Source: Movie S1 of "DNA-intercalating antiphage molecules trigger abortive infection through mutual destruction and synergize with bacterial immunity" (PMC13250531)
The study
The authors test how daunorubicin, a DNA-intercalating small molecule, affects infection of Escherichia coli by phages from the BASEL collection. They use plate and liquid infection assays, sequencing, proteomics and single-cell imaging.

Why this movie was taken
It is the drug-free condition, to be compared with a matching movie with 2.5 µM daunorubicin. The cells are E. coli K-12 MG1655 ΔRM, which lacks its native restriction-modification systems, the PifA and RexAB defences and the O-antigen barrier. They sit in a shallow microfluidic chamber (60 × 60 µm, about 1 µm high) flushed with LB medium at 200 nl/min. Phage Bas33 (a Tequintavirus, related to T5) is supplied continuously with the medium at 10^9 PFU/ml. Single panel: phase contrast in grey, with propidium iodide fluorescence in red; this dye enters cells whose membrane has become permeable. Printed clock: 3 to 214 min in the first and last usable frames. The methods give 5 min intervals, but the file has about 246 distinct frames, so the frame spacing is uncertain. Scale bar 10 µm.

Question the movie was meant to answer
How do growth, appearance and membrane permeability of individual cells change over time when phage is supplied without the drug?

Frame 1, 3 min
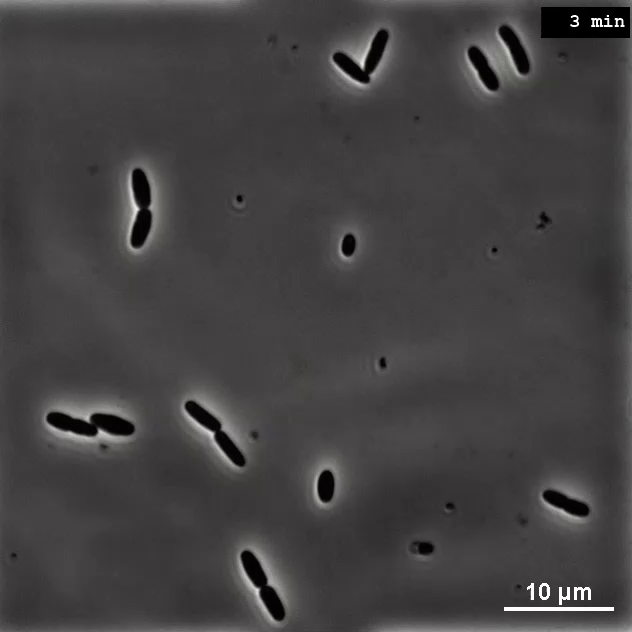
The system is a lytic phage meeting dividing bacteria. Each *E. coli* rod keeps its shape with a peptidoglycan wall between two membranes, elongates in the flowing LB, and divides by constricting at midcell. Bas33 particles, too small to resolve here, arrive continuously with the medium. Related T5-like phages bind outer-membrane transporters such as FhuA or BtuB and inject their DNA in two steps: early genes enter first and shut down and degrade the host chromosome, then the rest of the genome follows. Later, holin and endolysin breach the inner membrane and wall and release progeny. Because this strain lacks several barriers and defences and no daunorubicin is present, the movie tests how infection runs with little to stop it.

At 3 min the roughly 15 cells look intact: they are uniformly phase-dark, meaning dense cytoplasm is retained, and none shows propidium iodide, so their membranes still exclude the dye. Several rods are constricted at midcell and many sit as paired sisters, evidence of recent or ongoing division. Two short oval cells may be small or tilted on end, and one small body with a pale end is possibly a damaged cell. Some cells may already carry adsorbed phage, but nothing visible shows infection yet.

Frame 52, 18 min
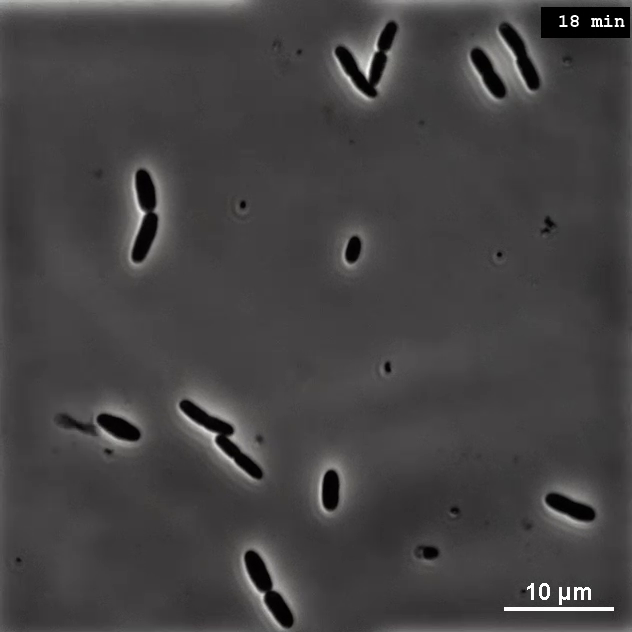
The first host cell bursts: between the 13 and 18 min images, one rod of the left-hand pair goes from dense and phase-dark to a pale, shrivelled remnant. Up to that step the rod was still lengthening, by roughly a fifth since 3 min, and its midcell furrow was deepening. Abrupt loss of cytoplasm without gradual fading fits phage lysis, in which holin opens the inner membrane, endolysin cuts the peptidoglycan and turgor expels the contents, probably with progeny. T5 itself has a latent period of about 50 min in rich medium (PMC7472727), so this cell was perhaps infected before the clock began. Its late growth and constriction fit that poorly, so envelope damage from many adsorbing phages is a serious alternative. The remnant shows no propidium iodide, possibly because its DNA was degraded, packaged or washed away.

Its sister, already stout at 3 min, stays dense and barely lengthens. Growth now varies between cells: both rods of the V-shaped pair, the slender upper right rod and the central chain all lengthen by about a third or more, and one V arm constricts deeply. The right-hand rod, the bottom pair and the upper bent cell gain only about a tenth or less. Those may already be infected, with division stalled, but phase contrast alone cannot prove it.

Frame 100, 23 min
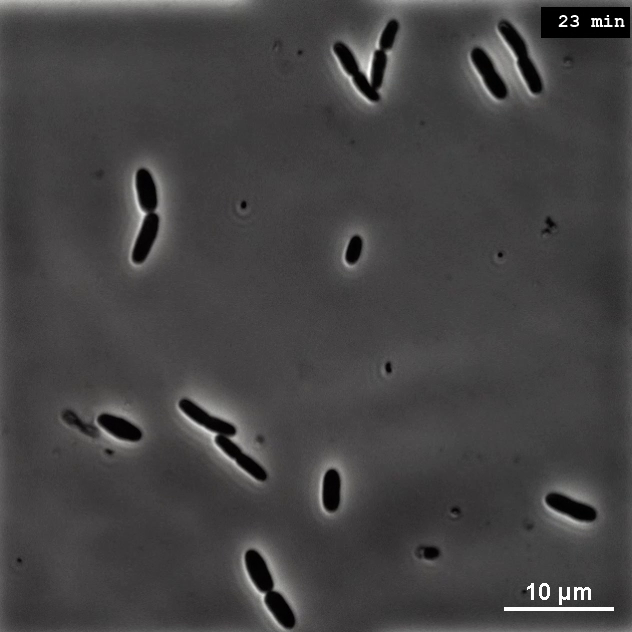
The population is splitting more clearly into cells that still run the division cycle and cells that have nearly stopped growing. The left arm of the V-shaped pair lengthens by roughly a tenth or more and pinches at midcell, while its already constricted partner separates further into two halves. FtsZ-directed wall synthesis therefore still works in these slender cells, either because no productive infection has begun or because it is too recent to show. The rods of the central chain also lengthen slightly.

The stouter cells, including both cells of the bent pair and the lysed cell's sister, change little in length yet stay dense and exclude propidium iodide. Their inner membranes are probably intact while phage takes over synthesis inside; slow growth for other reasons remains possible.

No further cell lyses. The burst cell's remnant curls into a thin, pale, looped ghost, probably collapsed envelope without turgor, and still shows no propidium iodide.

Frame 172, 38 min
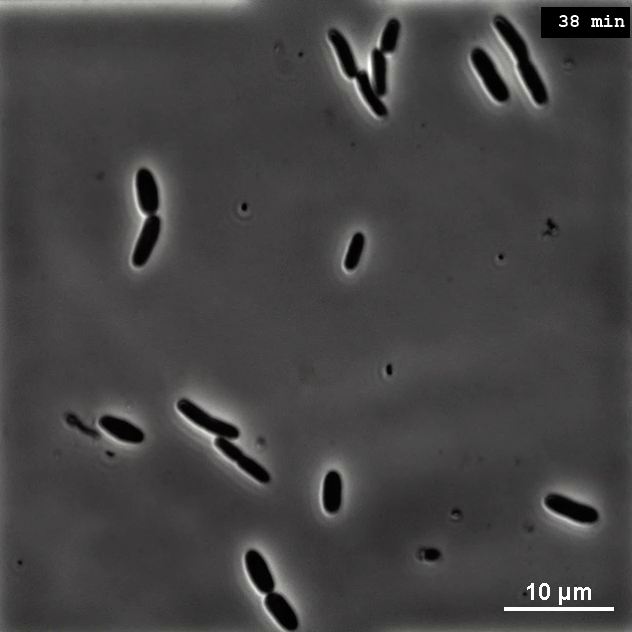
The cells are sorting further into a few that still grow and divide and a majority that has nearly stalled. The left arm of the V-shaped pair lengthens by almost half and separates into two daughters that slide past each other, close to normal LB growth; the constricted rod of the upper right pair gains about a fifth to a quarter. Wall synthesis and division machinery evidently still work there, despite continuous exposure to phage.

The small isolated cell also lengthens steadily, by more than a third, so it is probably a short newborn rod rather than one tilted on end. By contrast, the two halves of the V pair's right arm are slowing: the lower gains about a sixth and the upper less than a tenth. The central chain gains less than a tenth, and its midcell furrows do not deepen. That fits recent phage takeover, but is not proof of it.

The stout cells barely lengthen. No further cell lyses or takes up propidium iodide, so the stalled cells still hold their inner-membrane barrier; infected ones would be in the latent period.

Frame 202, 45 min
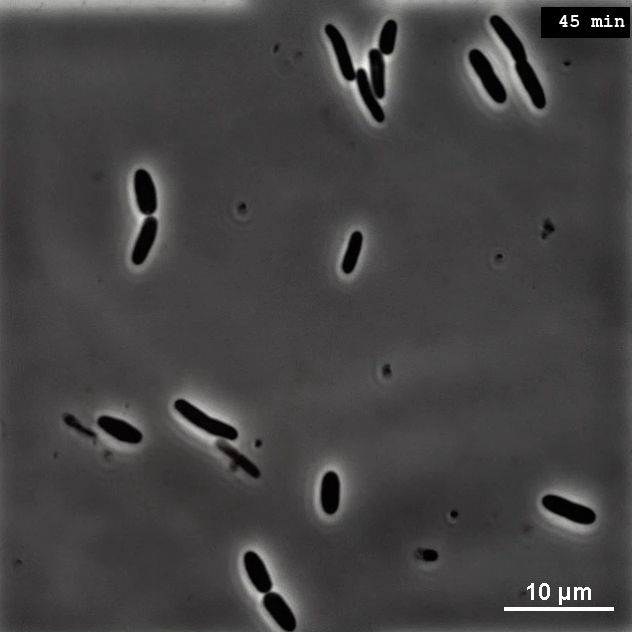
A second host cell loses its envelope barrier: the lower rod of the central chain goes from dense and phase-dark to partly pale within this 7 min step, and a small tuft of material bulges from its midcell furrow. Probably phage endolysin has cut the peptidoglycan and turgor has pushed contents out at the half-built septum, where the wall was being remodelled. The half nearer its sister is palest while the far half keeps more cytoplasm, so emptying is incomplete. A faint propidium iodide signal, the first seen here, reports that dye now reaches nucleic acid still inside.

This supports the earlier reading that the chain's slowdown reflected phage takeover, and the timing suits a T5-like latent period if infection began near the clock's start. Its sister stays dense and barely lengthens, so neighbours are not synchronised.

The V pair's two new daughters and the small isolated rod each gain about an eighth to a seventh, so growth continues there. The stout cells remain stalled, dense and dye-free.

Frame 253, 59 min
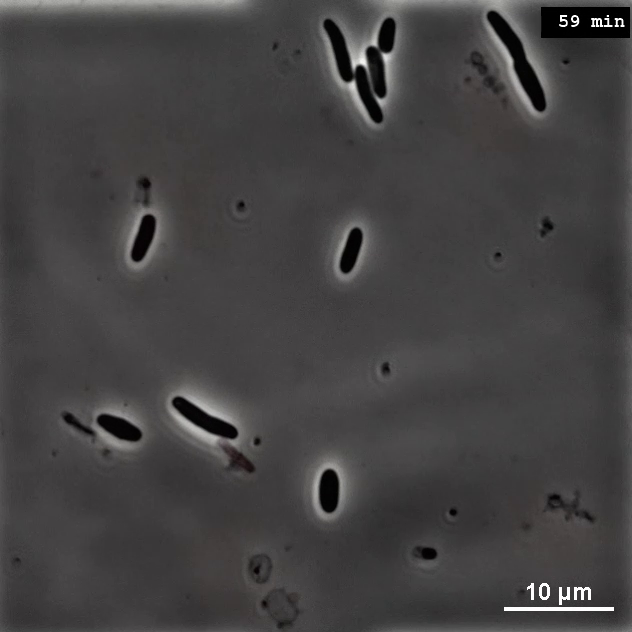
The infection reaches a wave of lysis: five stout, stalled cells burst within 14 min, each losing its dense cytoplasm within a single step of about 5 min. One cell of the bottom pair goes first, then the lone right-hand rod and the stout neighbour of the constricted rod, and finally the other bottom cell and the upper cell of the bent pair. This strongly supports the reading that stalled growth was the phage's latent period, with lysis timed cell by cell, probably by holin.

The bottom pair leaves rounded ghosts, so peptidoglycan no longer holds the rod shape, as expected from endolysin; others break into fragments. These remnants hold little propidium iodide, and the faint haze near some may be escaping nucleic acid. The earlier leaky rod stains most strongly at 49-54 min, then loses about half of that signal by 59 min as its remnant collapses, so the nucleic acid reached by the dye is soon degraded or lost.

The slender cells also slow, gaining only about a tenth or less. They are perhaps now infected too, and remain dense and dye-free. The bent pair's surviving cell shows a first trace of propidium iodide at 59 min, close to the detection limit.

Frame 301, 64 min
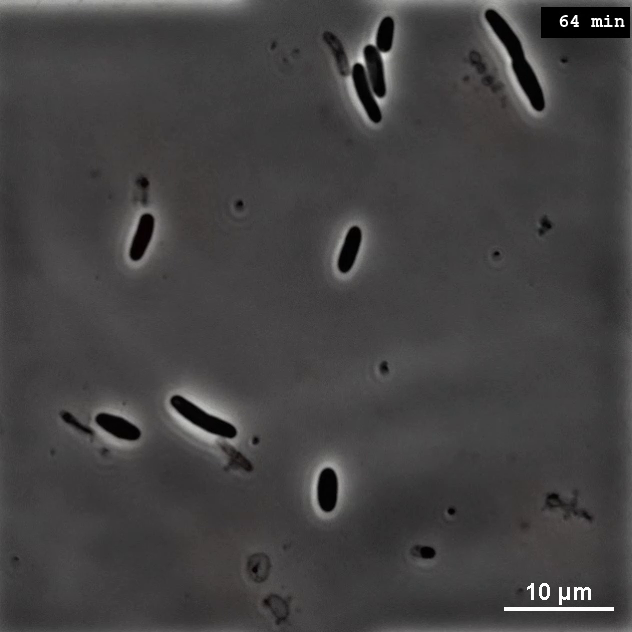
Lysis now reaches a cell that was recently growing and dividing. The outer rod of the upper cluster, apparently one of the V pair's two new daughters, turns from dense to a pale, mottled ghost within one step. Phage can therefore complete its takeover after, or perhaps across, a host division. Unlike the rounded ghosts, this one keeps a narrow rod outline, so some peptidoglycan or outer membrane probably still holds its shape. Its sister remains dense, and the constricted right-hand rod gains almost no length, consistent with infection spreading into the last growing cells.

The faint propidium iodide signal in the surviving cell of the bent pair strengthens slightly while the cell stays dense and rod-shaped. Its inner membrane may be starting to leak before the wall fails, possibly through early holin damage, though the signal is still near the detection limit.

Older remnants keep disintegrating: the lowest ghost shrinks, and the first leaky rod stains more weakly, probably as its nucleic acid is degraded or washed away.

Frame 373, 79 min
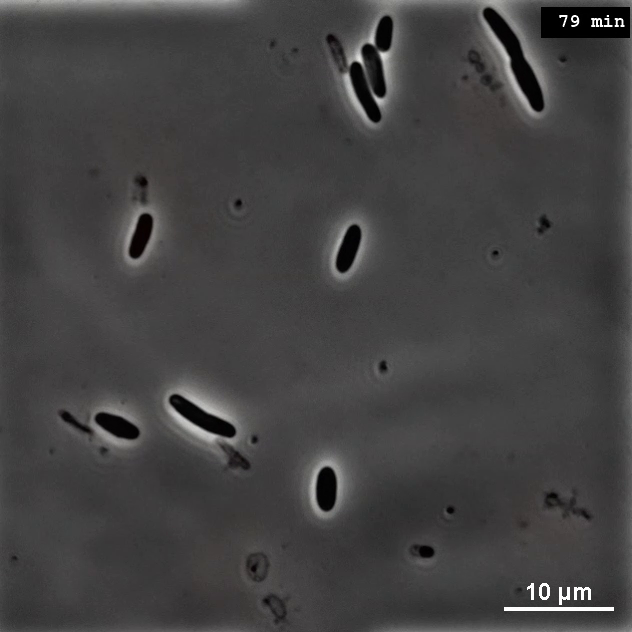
The lysis wave pauses. No further host cell bursts in these 15 min, and the remaining dense cells have almost stopped lengthening. A healthy rod in LB would lengthen by roughly half in this time, yet the constricted rod and the lone central rod gain only a few percent, and the midcell furrow does not deepen. The lone rod does widen by about 7%, so some expansion continues without elongation and the once-slender cell is becoming stout like those that burst. This fits phage shut-off of host growth having reached nearly every survivor, although starvation or other damage would look similar. T5 also makes a protein, Hdi, that disrupts FtsZ rings and blocks division (PMC10714956); whether it acts here is unknown. Several stout cells were already stalled before 23 min, so their latent period is long or their infection has stalled.

The survivor of the bent pair stains slightly more strongly with propidium iodide while staying dense and rod-shaped. Dye therefore enters without bulk loss of cytoplasm. The holin explanation offered earlier now looks less likely, because in well-studied phages lysis usually follows holin opening within seconds to minutes; a small, slow membrane leak fits better.

The first leaky rod's remnant loses more stain, consistent with continuing loss of its nucleic acid.

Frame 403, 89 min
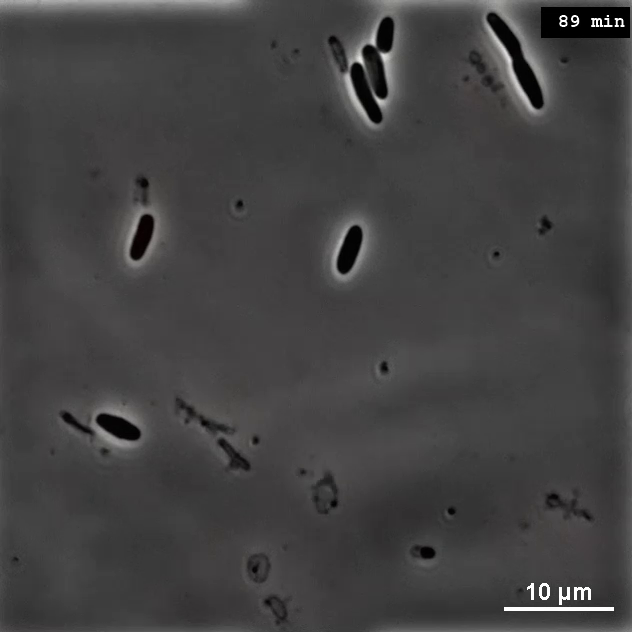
Lysis resumes after the pause, and two arrested hosts burst within 10 min, each in a single 5 min step. The surviving rod of the central chain goes first, about 35-40 min after its leaky sister. Next is the isolated stout oval cell near the bottom pair's ghosts. Both were dense until the step in which they burst, apart from a small pale spot at one pole of the chain rod, perhaps an early local defect. For these two, arrest was therefore probably a long latent period rather than failed infection. The sisters' different timing points to separate infections or variable lysis clocks.

The chain rod leaves a ragged strand with only traces of propidium iodide, the oval cell a rounded, unstained ghost. Little host DNA seems to remain inside either.

The constricted rod shrinks: it shortens by about 7%, becomes narrower and loses about a sixth of its outline area while still excluding dye. Other dense cells do not shrink with it, so this is probably a loss of turgor or water in that cell. The bent pair's survivor keeps its shape and stains slightly more, further evidence of a slow leak. One upper-cluster rod stays patchily pale without collapsing.

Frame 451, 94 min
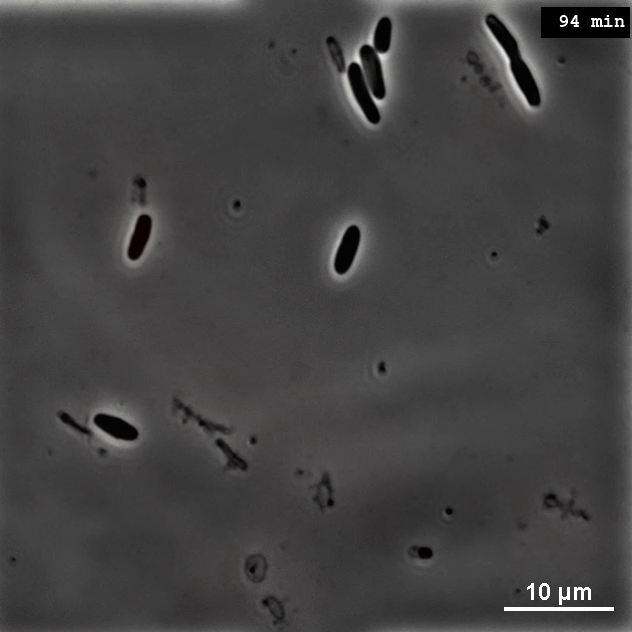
No further host bursts in this 5 min step, but the constricted rod goes on shrinking. It loses a further 5% of its length and 8% of its outline area, its midcell furrow narrows, and pale streaks appear inside, all while it excludes propidium iodide. A cell losing turgor behind a still-intact inner membrane would do this; partial loss of contents is an alternative. The lone central rod and the first lysed cell's stout sister keep their length, dense cytoplasm and dye exclusion. They still have a working inner-membrane barrier but show no detectable growth, consistent with a long latent period or a stalled infection.

The ghost of the oval cell that burst just before also changes. Its rounded envelope crumples within one step into a smaller, ragged remnant, probably because the cut peptidoglycan can no longer support it without turgor. The bent pair's survivor stains more strongly with propidium iodide while remaining dense, so dye is still accumulating through a slow leak.

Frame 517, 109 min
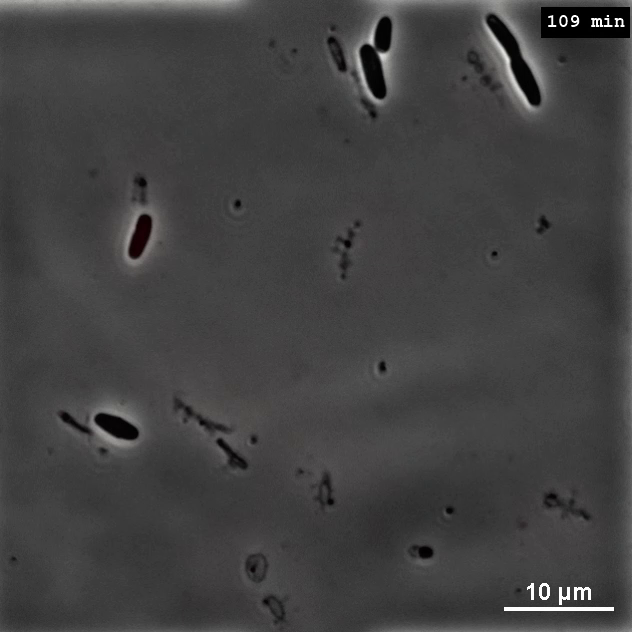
Two more arrested hosts lyse in the same 5 min step, between 94 and 99 min, and then no others burst. The lone central rod, dense and dye-free at 94 min, becomes a beaded strand, probably envelope broken into fragments and vesicles. A slender upper-cluster rod, probably the sister of the daughter that burst by 64 min, leaves only a thin trail. Neither remnant clearly holds propidium iodide, so little accessible nucleic acid seems to remain. Their arrest therefore most likely hid a long latent period, and the roughly 35 min gap between probable sisters again points to separate infections or variable lysis clocks.

The neighbouring cluster rod now looks uniformly dense, so its earlier patchy paleness was probably optical interference from the adjacent cell rather than lost cytoplasm. The constricted rod reaches its smallest size at 99 min, about 15% shorter than at 79 min and with about a quarter less outline area, notched at midcell and streaked with pale patches. By 104 min it has partly re-expanded and darkened. So quick a reversal, without dye entry, suggests that the inner membrane stayed sealed and turgor partly returned.

The bent pair's survivor stains distinctly more strongly yet keeps its shape, as expected if dye keeps entering through a slow leak.

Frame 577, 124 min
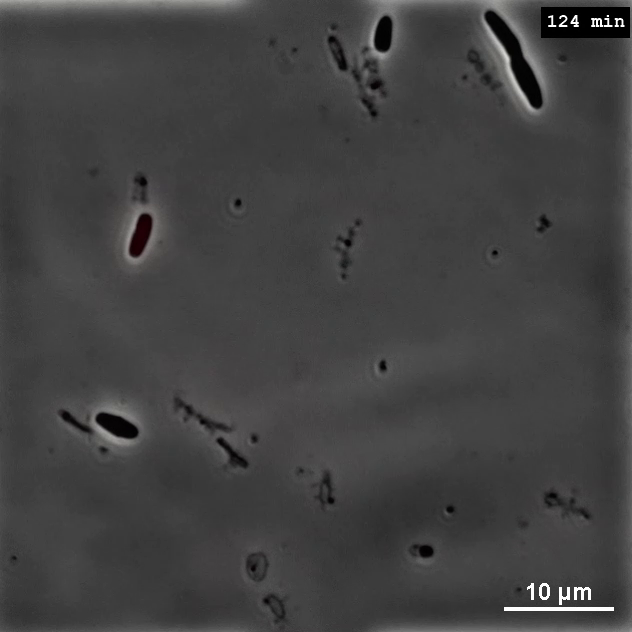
One more arrested host completes lysis: the larger of the two dense rods left in the upper cluster bursts between 114 and 119 min. It holds its full density and excludes dye up to that step, then leaves scattered fragments and vesicle-like bodies without clear propidium iodide. This repeats the abrupt, cell-by-cell endpoint seen before, with probably little accessible nucleic acid left behind. The adjoining small cell stays dense and dye-free, so even a burst in direct contact does not immediately destroy a neighbour.

The constricted rod lengthens by about 7% and widens too, and its furrow relaxes rather than deepening. It remains smaller than before it shrank, so this is more simply a refilling of the existing wall as turgor returns than new growth. Dye exclusion throughout means its inner membrane still holds.

The first lysed cell's sister remains dense and dye-free. The bent pair's survivor keeps its rod shape while its stain rises by about a third, so dye is still entering and its slow leak has not led to collapse.

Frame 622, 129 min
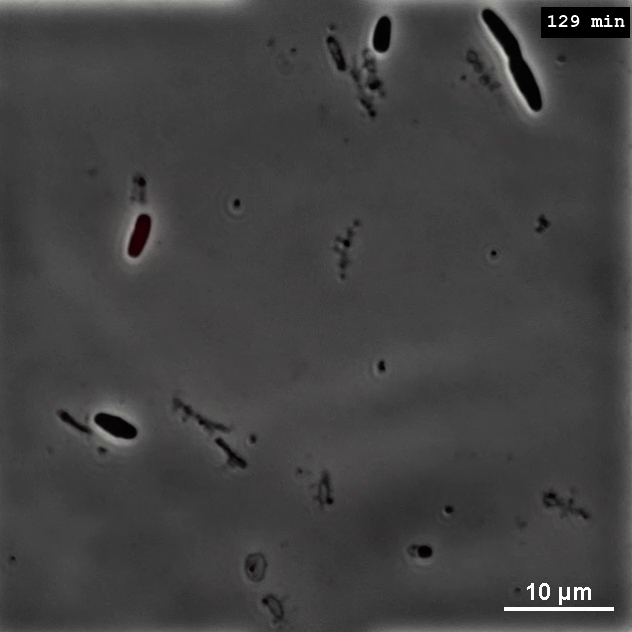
The constricted rod is still re-expanding, which fits returning turgor better than renewed growth. It gains roughly 4% in length in this 5 min step and widens slightly, bringing it close to its size at 79 min, and it excludes propidium iodide. Its furrow opens with the rest of the cell instead of deepening, as expected when an existing wall refills and unlike division. A sealed inner membrane and some remaining ability to accumulate solutes would explain this, so the cell probably is not fully de-energised. New wall synthesis is not needed, and infection of this cell remains possible.

No host bursts. The small upper-cluster cell and the first lysed cell's sister stay dense and dye-free and do not expand, so the swelling belongs to this rod and is not a shared change in the medium. The bent pair's survivor keeps its rod shape and its stain rises by about a tenth, so dye entry continues.

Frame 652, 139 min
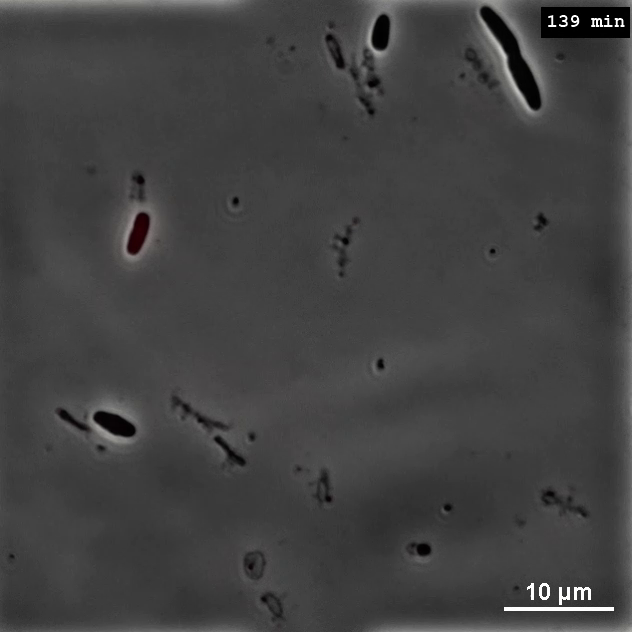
The surviving cells change slowly over these 10 min, and no further host bursts. The constricted rod gains only 1-2% and then stops at the length and width it had at 79 min, before it shrank. Stopping at its former size supports the view that it refilled its old wall and did not resume growth. It remains dense and excludes propidium iodide, so its inner membrane still holds.

The small upper-cluster cell stays dense, dye-free and static. The first lysed cell's sister also keeps its shape, but a trace of propidium iodide signal appears in it, close to the detection limit and possibly the start of a slow leak. The bent pair's survivor stains about a fifth more strongly while becoming slightly smaller, so dye is still entering a cell that is losing a little volume inside a wall that holds.

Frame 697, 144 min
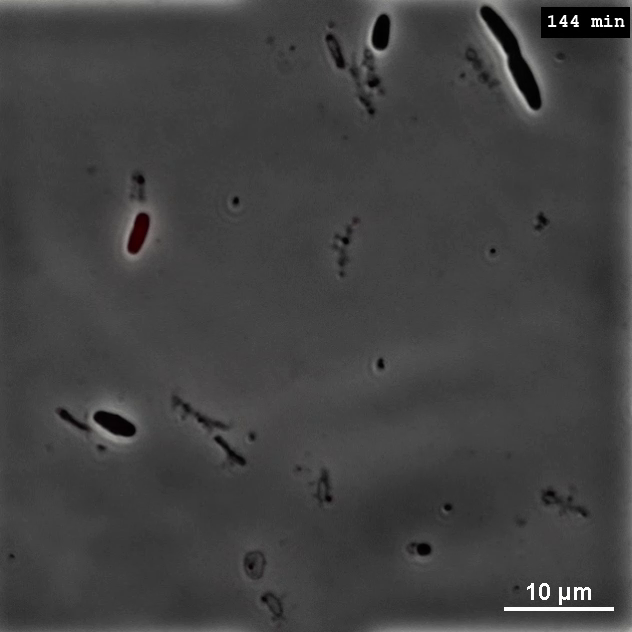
The surviving hosts stay arrested: none bursts, measurably lengthens or newly takes up propidium iodide in these 5 min. The constricted rod adds no length and its furrow does not deepen, so its re-expansion is complete. The small upper-cluster cell is also static, and both exclude dye, so their inner membranes still hold. The first lysed cell's sister keeps its shape and its trace of signal.

Simply not having met a phage is an unlikely reason for survival. At 10^9 PFU/ml, typical adsorption rates from other coliphages predict roughly one encounter per cell every minute or so, if that titre reaches the chamber. Scarce receptors or a stalled infection are more plausible, but these images cannot separate them.

The bent pair's survivor stains more strongly again, by roughly an eighth, and shrinks by a few percent. Dye is therefore still accumulating on nucleic acid held inside a leaky membrane and a still-intact wall. The older ghosts no longer visibly break down.

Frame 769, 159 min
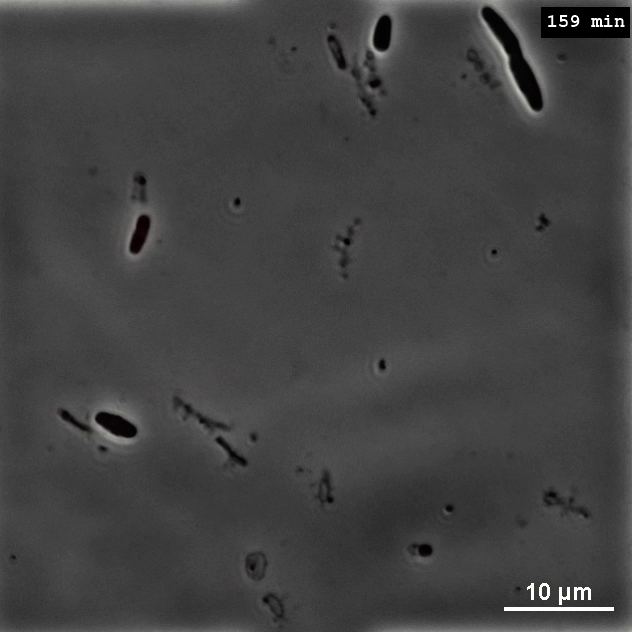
The bent pair's survivor abruptly stops gaining propidium iodide signal and begins to lose it. Its stain drops by about a third between 144 and 149 min and by about two thirds by 159 min, while the cell narrows and loses nearly a fifth of its outline area but stays phase-dark and rod-shaped. This fits a leaky cell losing turgor and small solutes inside a wall that still holds, as nucleases, either host or phage, break down its DNA and RNA into pieces that bind less dye. Bleaching fits poorly, because the stain had risen for more than an hour under repeated imaging. An exposure change is also unlikely, because the trace of signal in the first lysed cell's sister does not drop. This is not phage-style bursting, because its dense contents are not suddenly lost.

The constricted rod and the small upper-cluster cell remain static, dense and dye-free, and the first lysed cell's sister keeps its shape. Ten to fifteen more minutes without lysis make a normal latent period less likely for them.

